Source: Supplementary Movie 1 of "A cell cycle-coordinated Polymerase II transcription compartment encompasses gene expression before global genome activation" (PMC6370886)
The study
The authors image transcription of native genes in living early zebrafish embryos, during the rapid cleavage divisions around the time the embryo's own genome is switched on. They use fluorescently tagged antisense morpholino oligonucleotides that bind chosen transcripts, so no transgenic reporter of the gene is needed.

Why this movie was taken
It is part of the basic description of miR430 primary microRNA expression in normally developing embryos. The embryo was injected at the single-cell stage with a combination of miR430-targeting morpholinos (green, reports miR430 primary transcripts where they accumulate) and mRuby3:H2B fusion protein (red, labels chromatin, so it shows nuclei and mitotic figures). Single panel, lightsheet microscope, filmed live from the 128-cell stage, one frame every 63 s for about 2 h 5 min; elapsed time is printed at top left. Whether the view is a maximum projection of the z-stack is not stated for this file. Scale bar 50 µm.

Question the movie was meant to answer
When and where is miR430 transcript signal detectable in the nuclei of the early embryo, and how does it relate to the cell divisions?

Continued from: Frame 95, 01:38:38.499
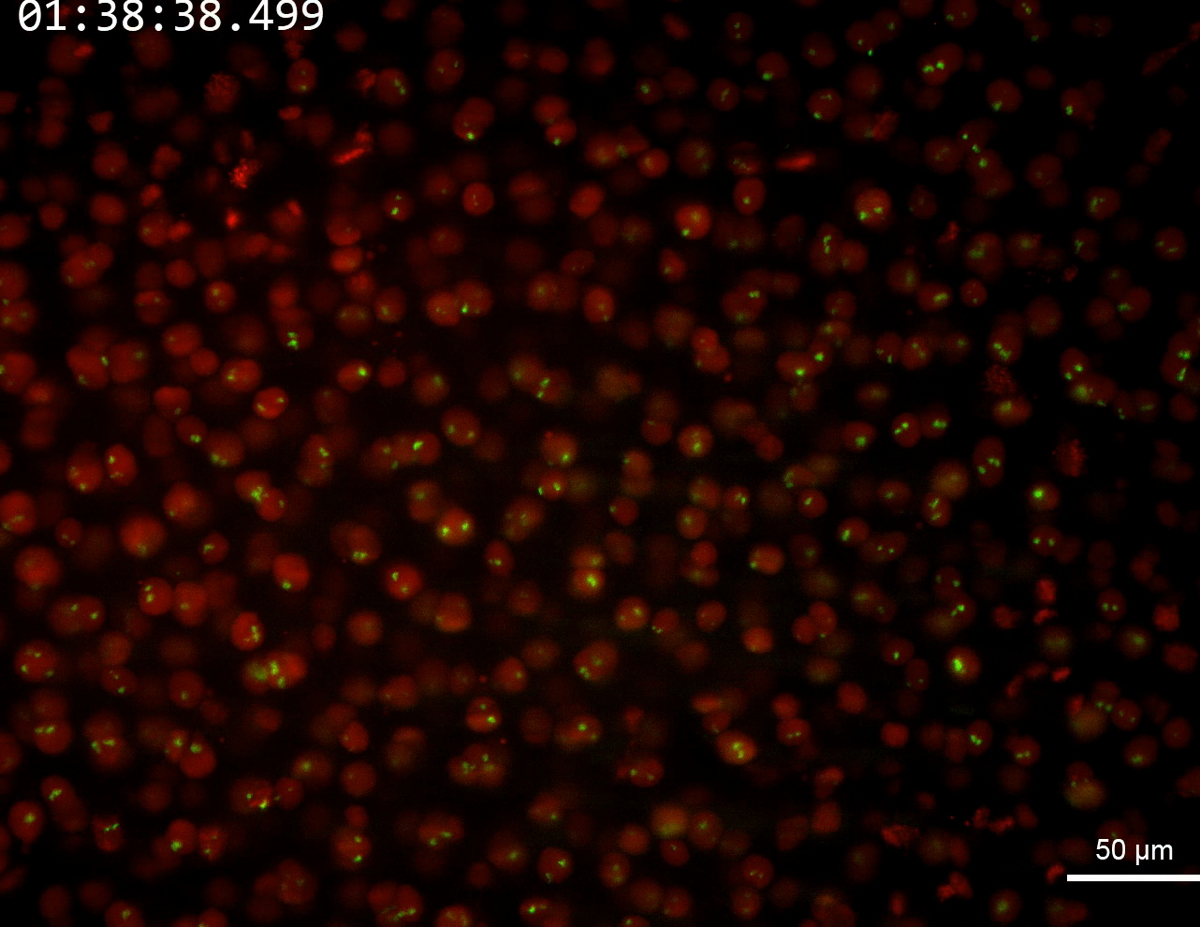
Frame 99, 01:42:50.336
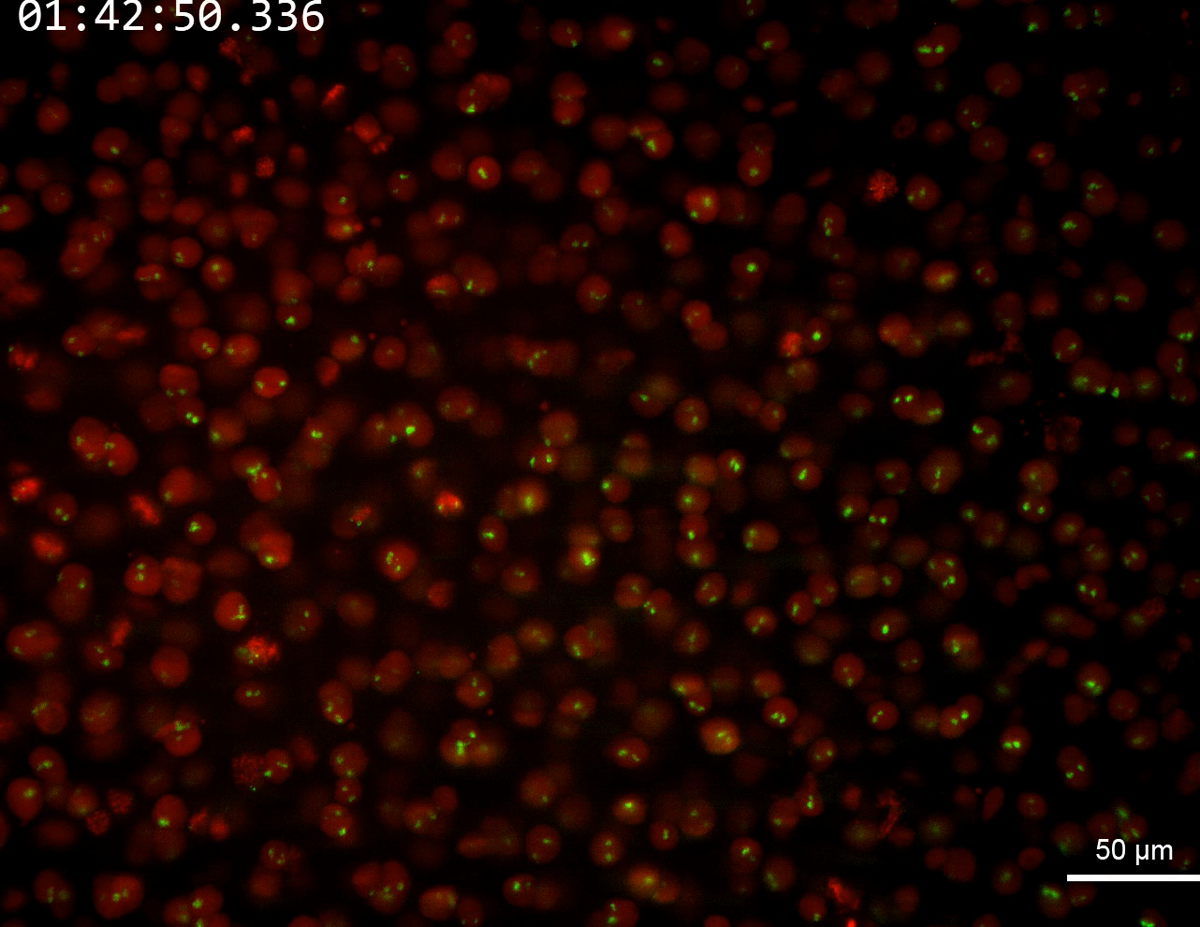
The blastomeres mostly sustain miR430 transcription, with only a minority leaving interphase. Many nuclei keep the same one or two foci on smooth H2B throughout, so each locus seems to have reached a steady state in which new transcripts roughly balance loss. About 11 minutes after foci became common, plates and rosettes remain a minority; at the comparable point last time, mitosis was already becoming widespread. This strengthens the case for further lengthening.

Several entrants lie close together on one side of the field, so neighbours may still share some timing. One large nucleus there has no clear foci at 1:38:38, shrinks within a minute and is condensed by 1:40:44, again showing that a dark, smooth nucleus can be about to divide; its transcripts may have been lost early or never gathered strongly. By contrast, a brightly transcribing nucleus condenses around 1:41:47 with signal still beside its chromosomes, and only specks remain a minute later. Shutdown thus accompanies mitotic entry, but its exact timing varies between cells.

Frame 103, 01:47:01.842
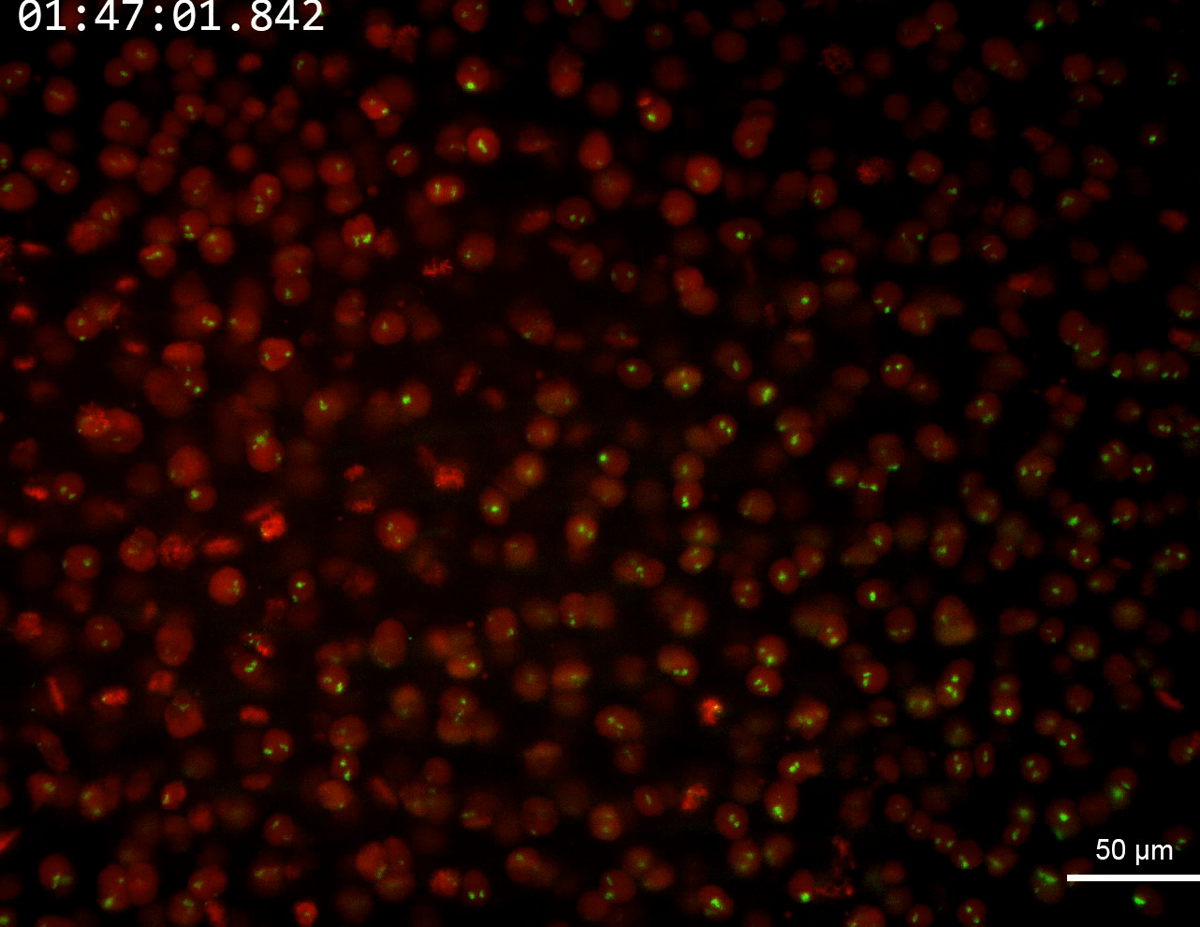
The blastomeres continue to enter mitosis one by one, mainly on one side of the field, while most nuclei on the other side stay smooth with bright miR430 foci. About 15 minutes after foci became common, most cells are still in interphase; at the comparable point last cycle, plates filled the middle of the field. This again supports a longer interphase and transcription window. The side now dividing first is the one that trailed in the earliest waves, so the original order has not been kept as cells lost synchrony.

Shutdown takes several routes. One nucleus with foci at 1:42:50 starts condensing and loses them within a minute, then forms a plate by 1:47:01. Another keeps its focus until it is compact at 1:45:59. A third still looks smooth as its foci dwindle over the last two minutes, perhaps an early polymerase block before condensation.

In one dividing cell, transcript particles move away from the condensed chromosomes to both sides, then vanish as the sister sets separate. This supports release into the cytoplasm followed by dispersal or decay. A nearby plate stays unseparated for about four minutes, which is no longer than plates lasted in the first divisions, so it gives no sign of a checkpoint delay.

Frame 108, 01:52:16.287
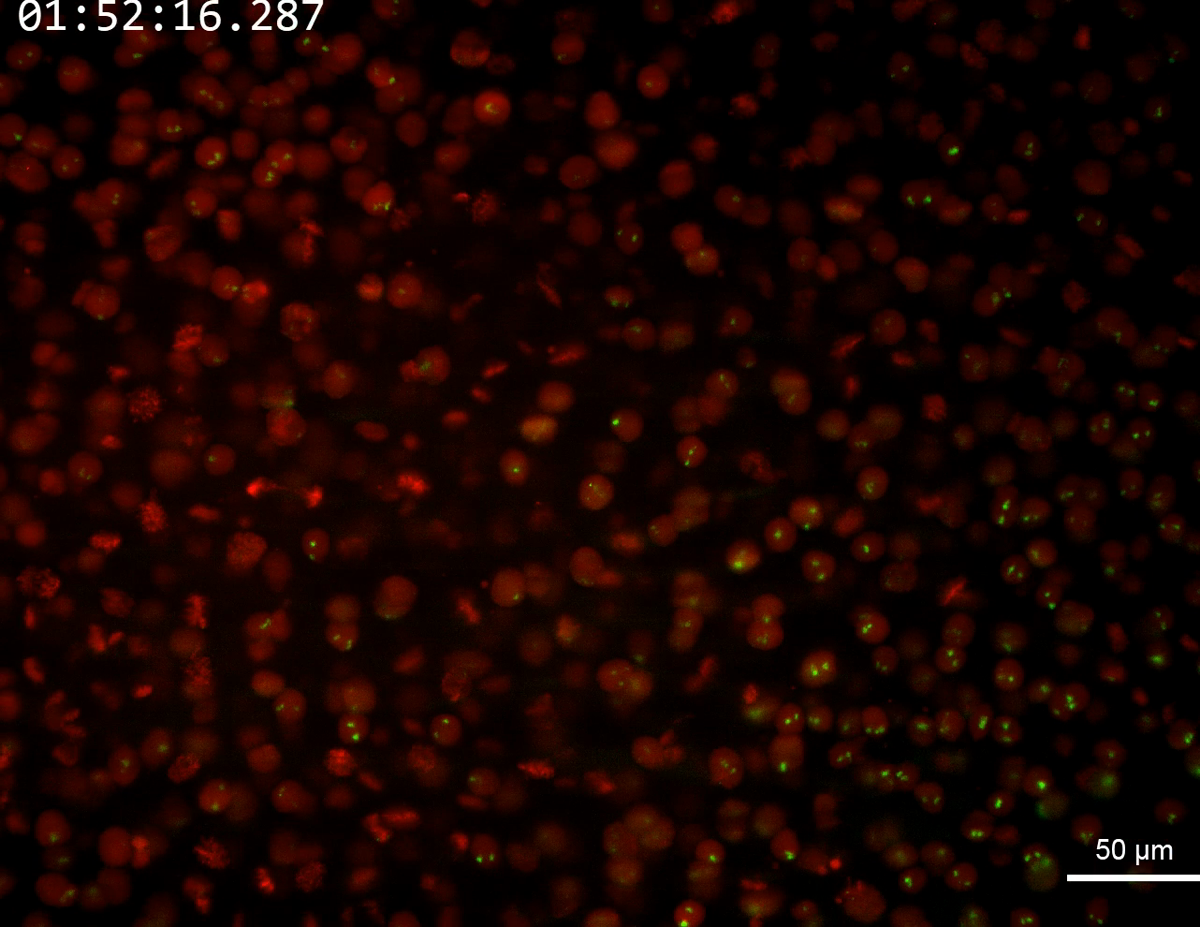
The blastomeres keep entering mitosis cell by cell, and miR430 signal is now waning across much of the field. Plates, rosettes and ragged chromatin have become more common on the side already dividing and extend into the middle, while many nuclei toward the opposite side stay smooth with bright paired foci. Many cells are still in interphase about 20 minutes after foci became common and 28 minutes after plates last filled the middle, so this cycle is clearly longer than the last one.

Two shutdown patterns appear. One condensed nucleus with a bright focus at 1:47:01 has only a speck a minute later and none by 1:49, as its chromosomes form a rosette. Several smooth mid-field nuclei instead dim gradually over about five minutes, their foci shrinking to specks. Unless focus drift explains it, transcription probably winds down in these cells before visible condensation.

One dividing cell has sister sets joined by a thin chromatin thread, again suggesting entangled or incompletely replicated DNA.

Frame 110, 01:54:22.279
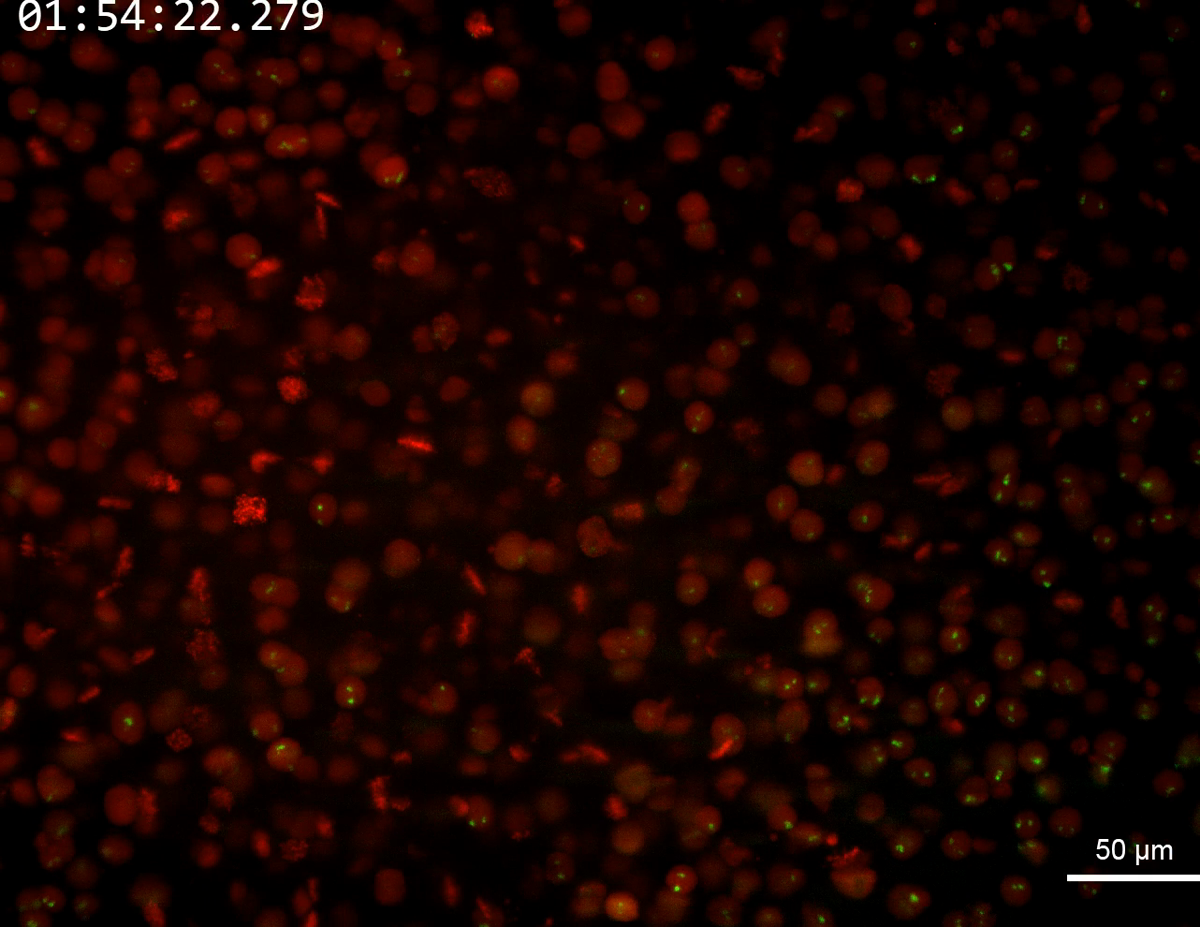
The blastomeres go on leaving interphase individually, and mitosis now reaches the side that had stayed mostly in interphase. New plates and compact chromatin lie there among smooth nuclei with bright, often paired miR430 foci, while mid-field foci dim further.

Once a cell commits, chromosome condensation is fast. On the side that divided first, one large nucleus with mottled H2B and no clear foci at 1:52:16 is compact a minute later and a rosette of separate chromosomes by 1:54:22. A neighbour goes from nearly smooth to granular to compact over the same two minutes, also without a lasting focus. In another, foci fade to traces as its H2B becomes granular, so shutdown can coincide with early condensation. Elsewhere, a large nucleus loses its focus while still smooth, again suggesting that transcription sometimes stops first, unless the focus left view.

The chromatin thread between the two sister sets has thinned almost to nothing, probably stretched, resolved or broken as the sets part.

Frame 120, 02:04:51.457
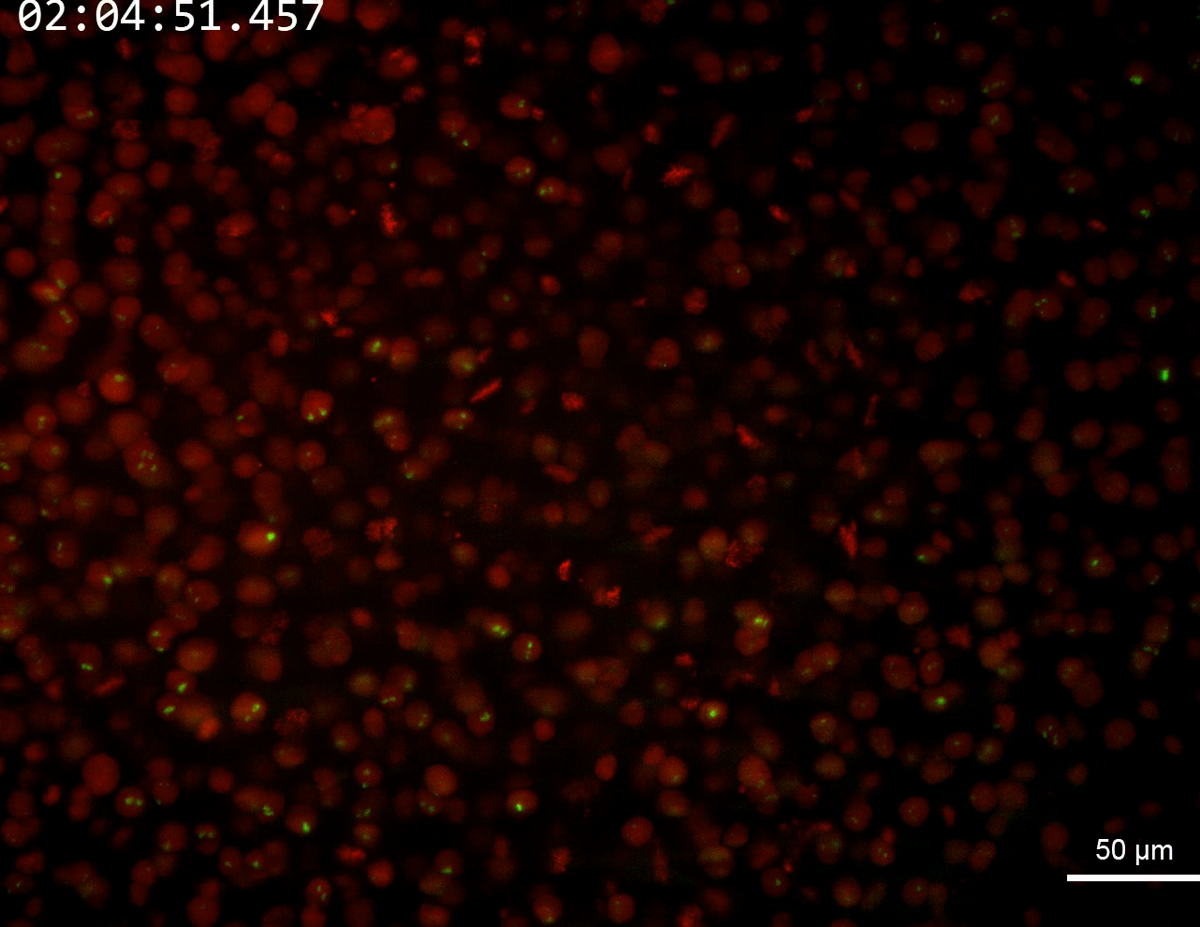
The blastomeres on the side that divided first now finish mitosis and restart miR430, while on the opposite side the signal wanes, so the balance of activity tips across the field. Plates and rosettes give way to smooth nuclei on the early side. Some there carry foci by 1:58:34 to 1:59:37, and more do by 2:01 to 2:04. One nucleus holds a bright pair for at least three minutes. Onset there last time was around 1:34, so this cycle took roughly 25 to 28 minutes, against about 21 before, confirming further lengthening.

On the late side, nuclei with bright foci fall from about 60% at 1:52 to about 16% now, as scattered plates appear; many nuclei there are small and dark, probably newly divided, although a good number keep faint foci. On the early side bright foci have recovered only to about a quarter of nuclei, so activation there is still building. Scattered mitoses continue everywhere.

One nucleus now shows about four specks, perhaps replicated gene copies, fragmented clusters or overlapping nuclei. A rosette stays unseparated for about three to four minutes, within the ordinary range for these cells. Across the movie, miR430 restarts after each division, but as interphase lengthens, active and silent cells increasingly coexist.

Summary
The blastomeres repeatedly switch miR430 on in interphase and lose its signal around mitosis. Starting at the 128-cell stage, they first divide about every 16 minutes, in waves. No nucleus has a focus in the first interphase. Faint foci mark about ten of 70 nuclei at 19 to 22 minutes (presumed 256-cell stage), about a third of nuclei around 37 minutes, and more than half around 55 minutes. Foci are often paired, consistent with the chromosome 4 homologues. They dwindle as H2B condenses, then return after nuclei re-form and grow. They are widespread again at 1:14 to 1:20 and 1:38 to 1:50, and are returning in some regions by 2:04.

Mitotic rounds are about 16, 17, 19, 24 and then 28 minutes apart, and neighbours lose synchrony, so active, silent and dividing cells increasingly coexist. Longer interphases give foci more time to build and persist. This fits the mid-blastula transition; in other zebrafish embryos synchrony falls sharply at cycle 10 (PMC13680386) and added Chk1 activity lengthens cycles (PMC4351100), though neither mechanism is shown here. Each cell's own cycle phase probably sets the timing: transcription must restart after every division, and mitotic entry stops it.

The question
Mostly answered. The link to division is clear: foci are nuclear, appear minutes after nuclei re-form, peak in large, smooth nuclei and shrink to traces or particles during mitosis. At 1:02:58 plates carry few specks, while at 1:19:45 and 1:42:50 most interphase nuclei have foci beside unmarked plates. Signal appears across the imaged field, in local waves that become patchier by 2:04:51.

First detection is at about 19 to 20 minutes, one cycle before foci become easy to see. This is a detection time, not the true start, because weaker transcription would be missed. The movie contains no control probe or transcription block. In other work, blocking transcription with α-amanitin removed miR-430 morpholino foci (PMC6803375), which supports reading them as transcripts.

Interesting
Transcript particles leave mitotic chromosomes, and one stays between separating sister sets around 1:08 before fading. Primary transcripts may be abandoned unprocessed in the cytoplasm. I am fairly confident of release, but not of fate. Single-molecule RNA FISH with a second probe, plus tracking of the particles, would test it.

Some nuclei lose foci while H2B is still smooth. One lost a bright pair at 1:19:45 and was compact two minutes later; another went dark around 1:22 and condensed by 1:26. Others keep foci on compact chromatin. Polymerase may be blocked shortly before visible condensation in some cells. Confidence is moderate, because foci can drift out of focus. Imaging a Cdk1 sensor and elongating polymerase in full z-stacks, with timed Cdk1 inhibition, would test this.

Some cells have bridges or trailing chromatin. Most plates and rosettes last an ordinary four to five minutes, so the movie gives little evidence of a checkpoint delay; in other work, zebrafish cleavage embryos lack a working spindle checkpoint until the mid-blastula transition (PMC4351100). Unfinished replication or imaging stress could explain the bridges. The bridges are clear, their cause is not. Comparing light doses and uninjected siblings, marking DNA damage and counting chromosome 4 signals would help separate these, and show whether extra foci reflect extra gene copies.

